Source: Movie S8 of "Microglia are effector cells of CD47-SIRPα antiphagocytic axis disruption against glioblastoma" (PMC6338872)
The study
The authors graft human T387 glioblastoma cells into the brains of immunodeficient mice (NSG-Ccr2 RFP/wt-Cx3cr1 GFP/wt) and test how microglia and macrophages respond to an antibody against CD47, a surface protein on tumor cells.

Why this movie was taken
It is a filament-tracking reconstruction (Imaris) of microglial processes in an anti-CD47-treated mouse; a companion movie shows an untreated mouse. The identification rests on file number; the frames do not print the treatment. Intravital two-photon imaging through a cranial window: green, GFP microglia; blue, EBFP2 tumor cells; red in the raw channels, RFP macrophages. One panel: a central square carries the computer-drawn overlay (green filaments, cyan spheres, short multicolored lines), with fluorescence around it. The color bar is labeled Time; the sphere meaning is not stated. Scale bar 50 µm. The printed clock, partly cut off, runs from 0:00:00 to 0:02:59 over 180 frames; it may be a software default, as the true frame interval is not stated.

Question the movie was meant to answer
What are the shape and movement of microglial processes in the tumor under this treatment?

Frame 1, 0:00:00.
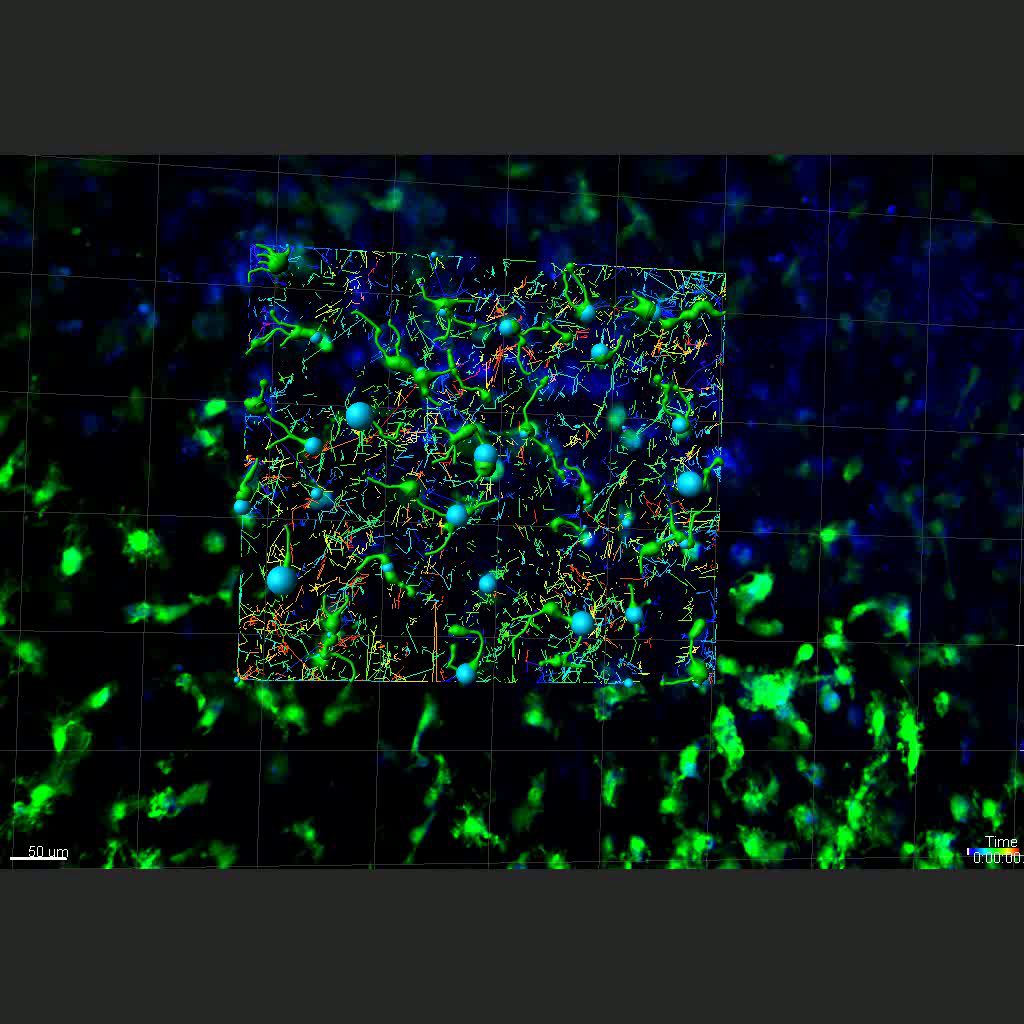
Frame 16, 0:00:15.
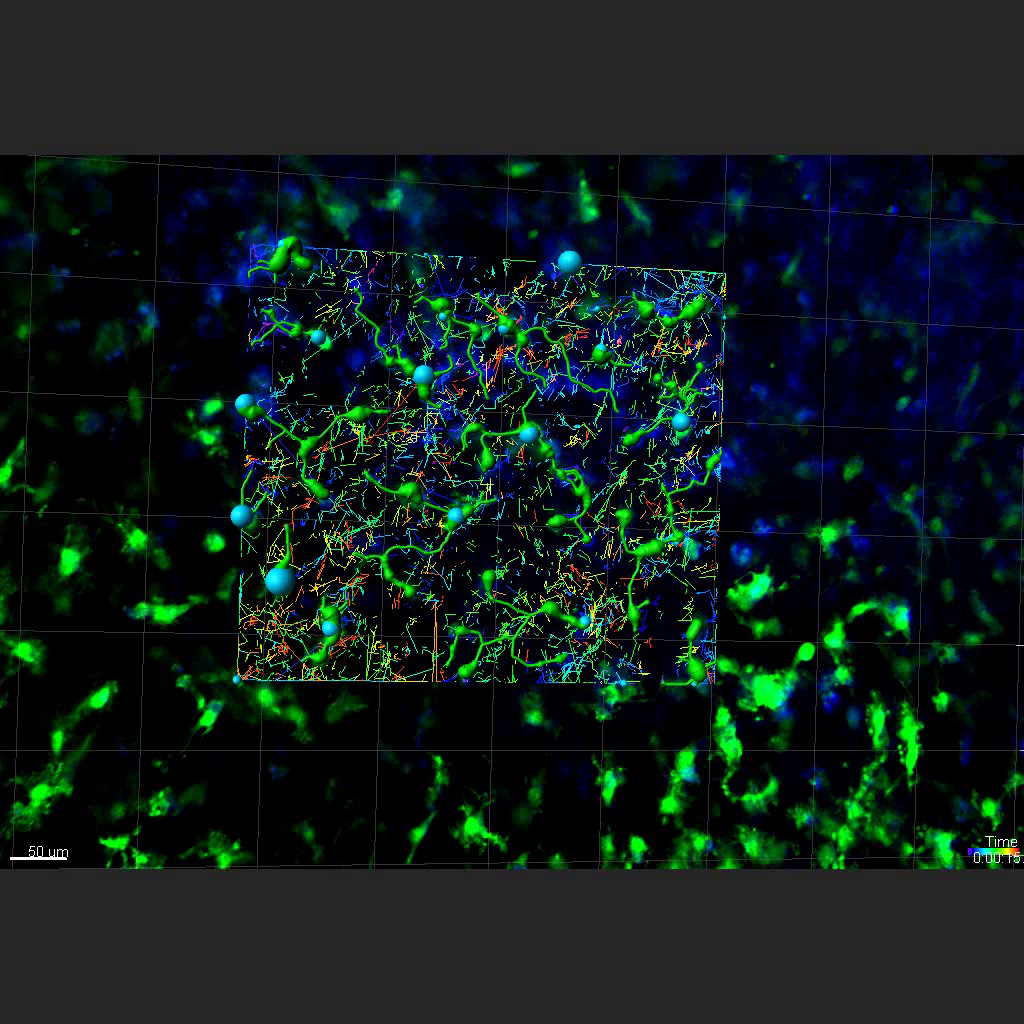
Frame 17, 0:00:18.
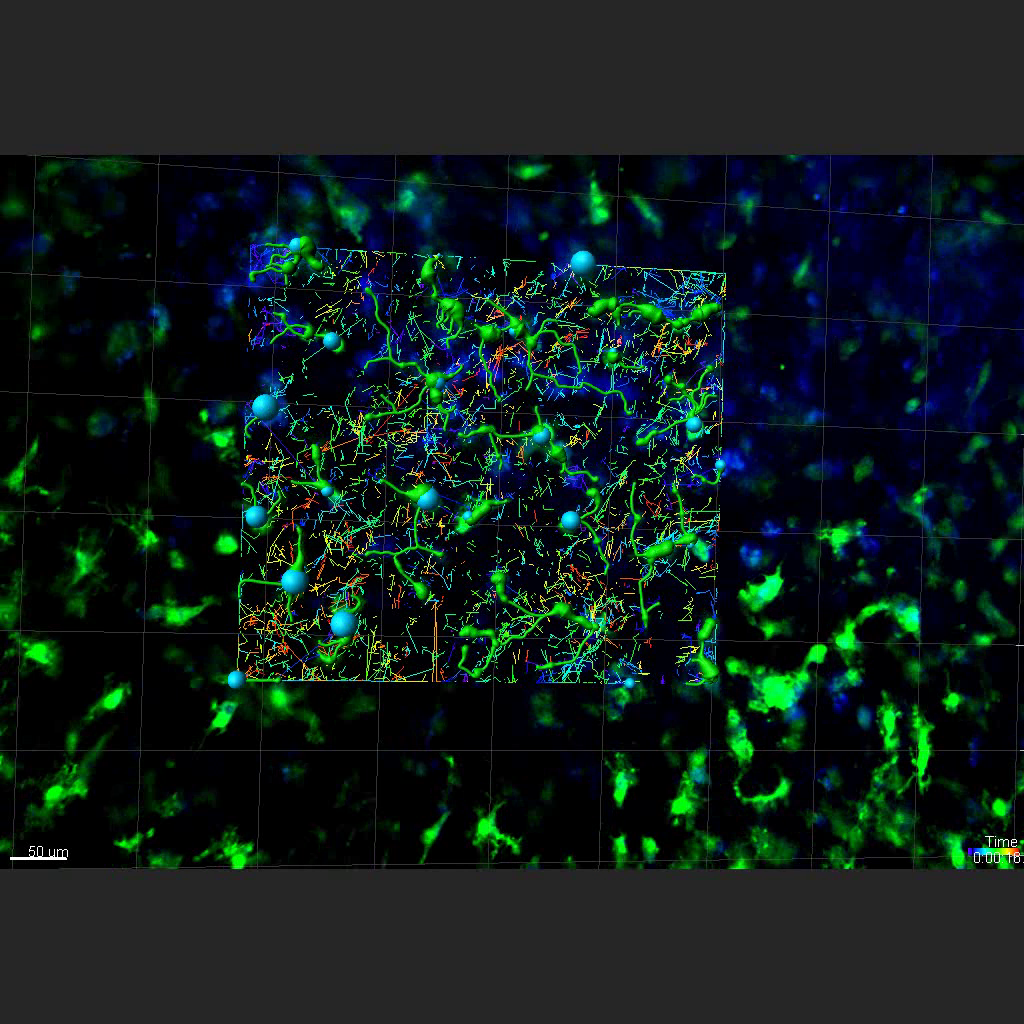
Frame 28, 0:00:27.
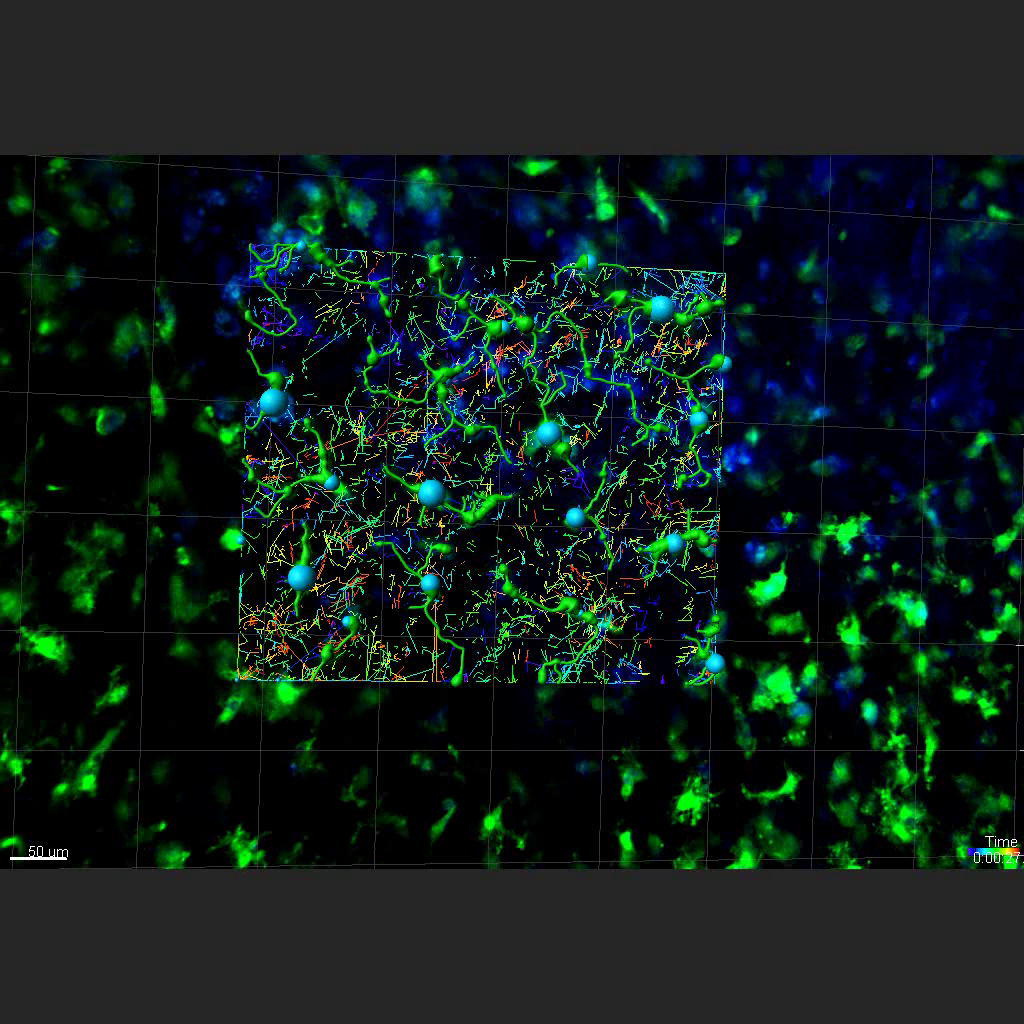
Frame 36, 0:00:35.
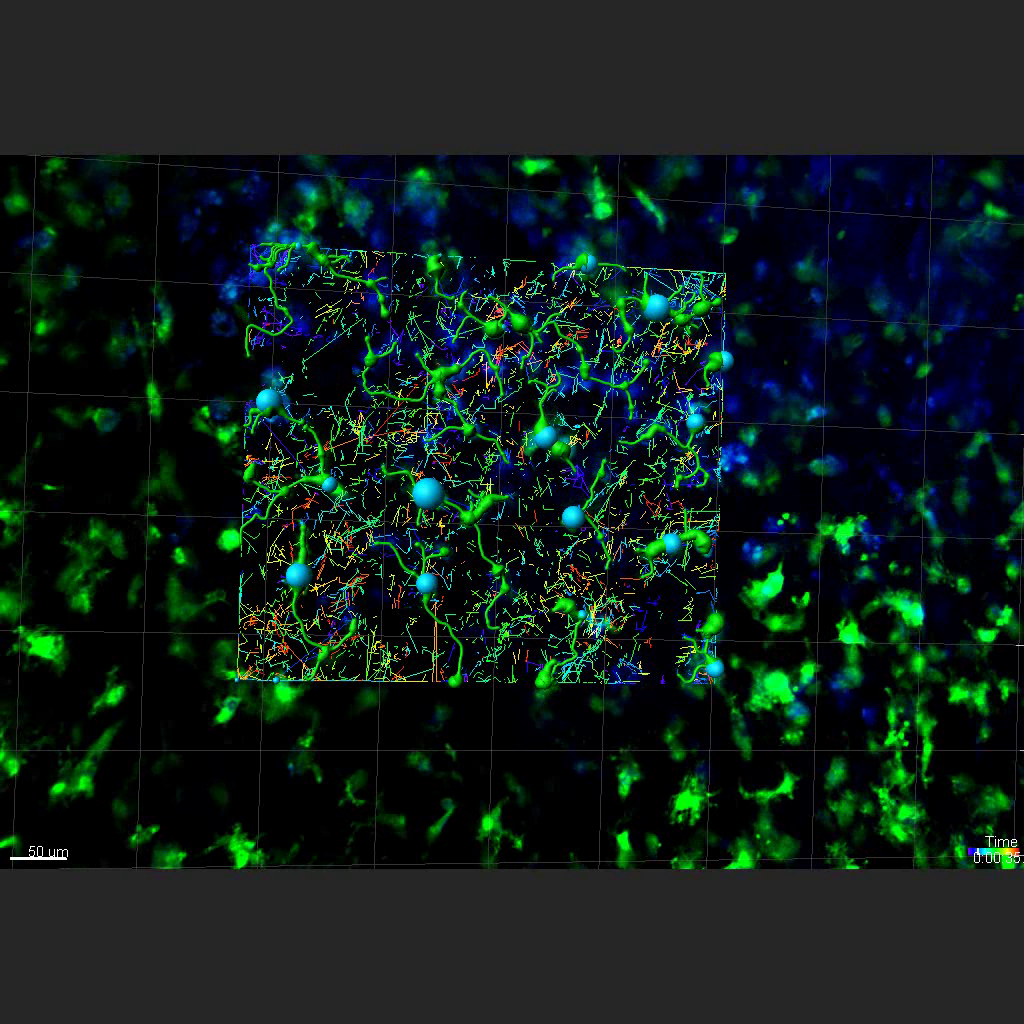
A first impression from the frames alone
The movie's 'time' may be depth or joined acquisitions: microglia are replaced progressively, in steps, and do not return. Seen: three GFP clusters appear in turn at different sites (about frames 1-75, 70-103 and 103-144). Bodies far apart appear or vanish together, and the opening view does not come back. The change is uneven: many profiles are swapped in one step at frame 37, while most bodies near the tumor stay recognizable from frame 146 to 180. The printed clock advances about one unit per frame with no gap at frame 37. Established: surveying microglia move processes while their bodies stay largely fixed. Inference: one mounted depth stack, strong z-drift, or several acquisitions joined together could all give this pattern. A uniform z-stack alone explains the steps poorly. Any of these would turn the published filament 'motility' largely into a comparison of different sections.

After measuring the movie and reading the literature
Microglia "time" movie behaves like a depth scan
In the movie said to show microglial processes moving over time, nearly the whole picture is gradually replaced and does not come back, as when the focus moves through tissue, so its process "speeds" may largely compare different depths; whether this was a depth stack or focus drift cannot be settled from the movie.

Surveying microglia move processes while their bodies stay largely fixed (established), so a time-lapse of one volume should keep the same bodies. S8 does not. The tests that would decide why, raw metadata and a matching z-stack, are not available.

What is seen: outside the tracing, registered GFP similarity falls from 0.98 at one frame to 0.12-0.22 at fifty, and first and last frames share almost nothing, 0.07, in both strips. In the right strip none of 180 frames finds a match above 0.28 more than 60 frames away. Bodies appear to sharpen and fade in place. The 'steps' at 16, 36 and 69 are mainly lateral jumps; registered, the one at 36->37 costs about ten ordinary frames. The observation stands, with the frame-37 swap softened.

What is inferred: a depth stack loaded as time is my best account (65%). Methods describe 100-200 um stacks in 1-um steps but time volumes only 7 um deep, and the one-second clock and S7's drawn width suggest software defaults. Against it, S8 does not dim, bodies last too long for 1-um sections, and turnover is uneven. One-way focus drift (27%) remains a serious rival. The untreated companion S7 changes more slowly, keeping 0.31 from first to last, so the case there is weaker. Under either account Fig. 5C's speed, in um/s, should not be read as motility without metadata. I did not track filaments; neighboring frames still share most structure.

A check across movies found shared recordings. S4's motion matches S8's after a quarter turn (0.98, -0.97; distant offsets at most 0.28 for the axis tested), and one GFP cluster with its rod and bright neighbor is recognizable in 4 of 4 paired frames. S5's motion matches S8's mirrored (0.94, -0.90), though two steps disagree and its image was not located. S3 matches a crop of S7 in 2 of 2 frames, 0.68-0.71 against at most 0.38 in other orientations, at the scale predicted by their printed bars. Captions call S5 and S7 untreated and S3, S4 and S8 anti-CD47, so at least one label or file order is probably wrong. A permuted file order is the simplest, untested answer. This says nothing about the survival or flow-cytometry results.

The paper does not report the problem in the parts read; SI figure images were not viewed. The general hazard is known (PMC7187339); only its application here is new.

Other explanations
(1) Real time-lapse with large uncorrected z-drift or swelling, about 27%. For: captions; lateral jumps; uneven turnover; a stable late stretch; no dimming in S8; slow turnover in S7. Against: needs one-way drift through many cell layers without a single revisit in 180 frames; S5 ends nearly black (bleaching or lost focus could also do this). It would damage the motility reading in a similar way. (2) Several acquisitions joined, about 5%. For: jumps at 16, 36, 69; S6 has a hard splice. Against: S8's worst right-strip step is still 0.82 after registration (0.69 in the bottom strip). (3) Real migration or turnover of microglia, about 3%. Against: bodies fade in place over the whole field; individual cells were not tracked, so local migration is not excluded. (4) Overlay artefact: rejected, strips lie outside the tracing.

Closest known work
Nearest opened: PMC7187339 (passages): review of multiphoton motion artefacts, stating that small axial disturbances mislead measures of small motile structures such as microglial processes. Same: the mechanism. Left as new: only its application to this movie, and the shared recordings below. PMC6513965 (opened, a check, passages): damage-directed process velocity about 1.2-2.6 um/min in vivo, a different behavior from surveillance, used only for scale. PMC7318612 (abstract only): z-motion correction with a reference volume. One search found no correction or critique of PMC6338872, limited to open PMC papers.

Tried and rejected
S5 could not be located in visible S8 or S4 by template matching (scores above 1 in a check are numerical failures), so its link rests on motion and frame count. S5 and S8 motion disagree at some steps: 36->37 S8 (4.9, -7.1) against S5 (-1.3, -3.1), and 37->38 (-0.1, 4.2) against (-2.2, 0.0) px (dy, dx); motion was compared over the first 125 steps only. S4-S8 motion looked weak (0.34, -0.17) until a quarter turn was allowed. Automatic matching placed the S4 cluster wrongly in S8. S3-S7 motion was not compared, and the side-by-side is hard to judge by eye under the overlay. Sphere test gave no 1-um step. Grid-line detection failed. A full cut at frame 37: not supported.

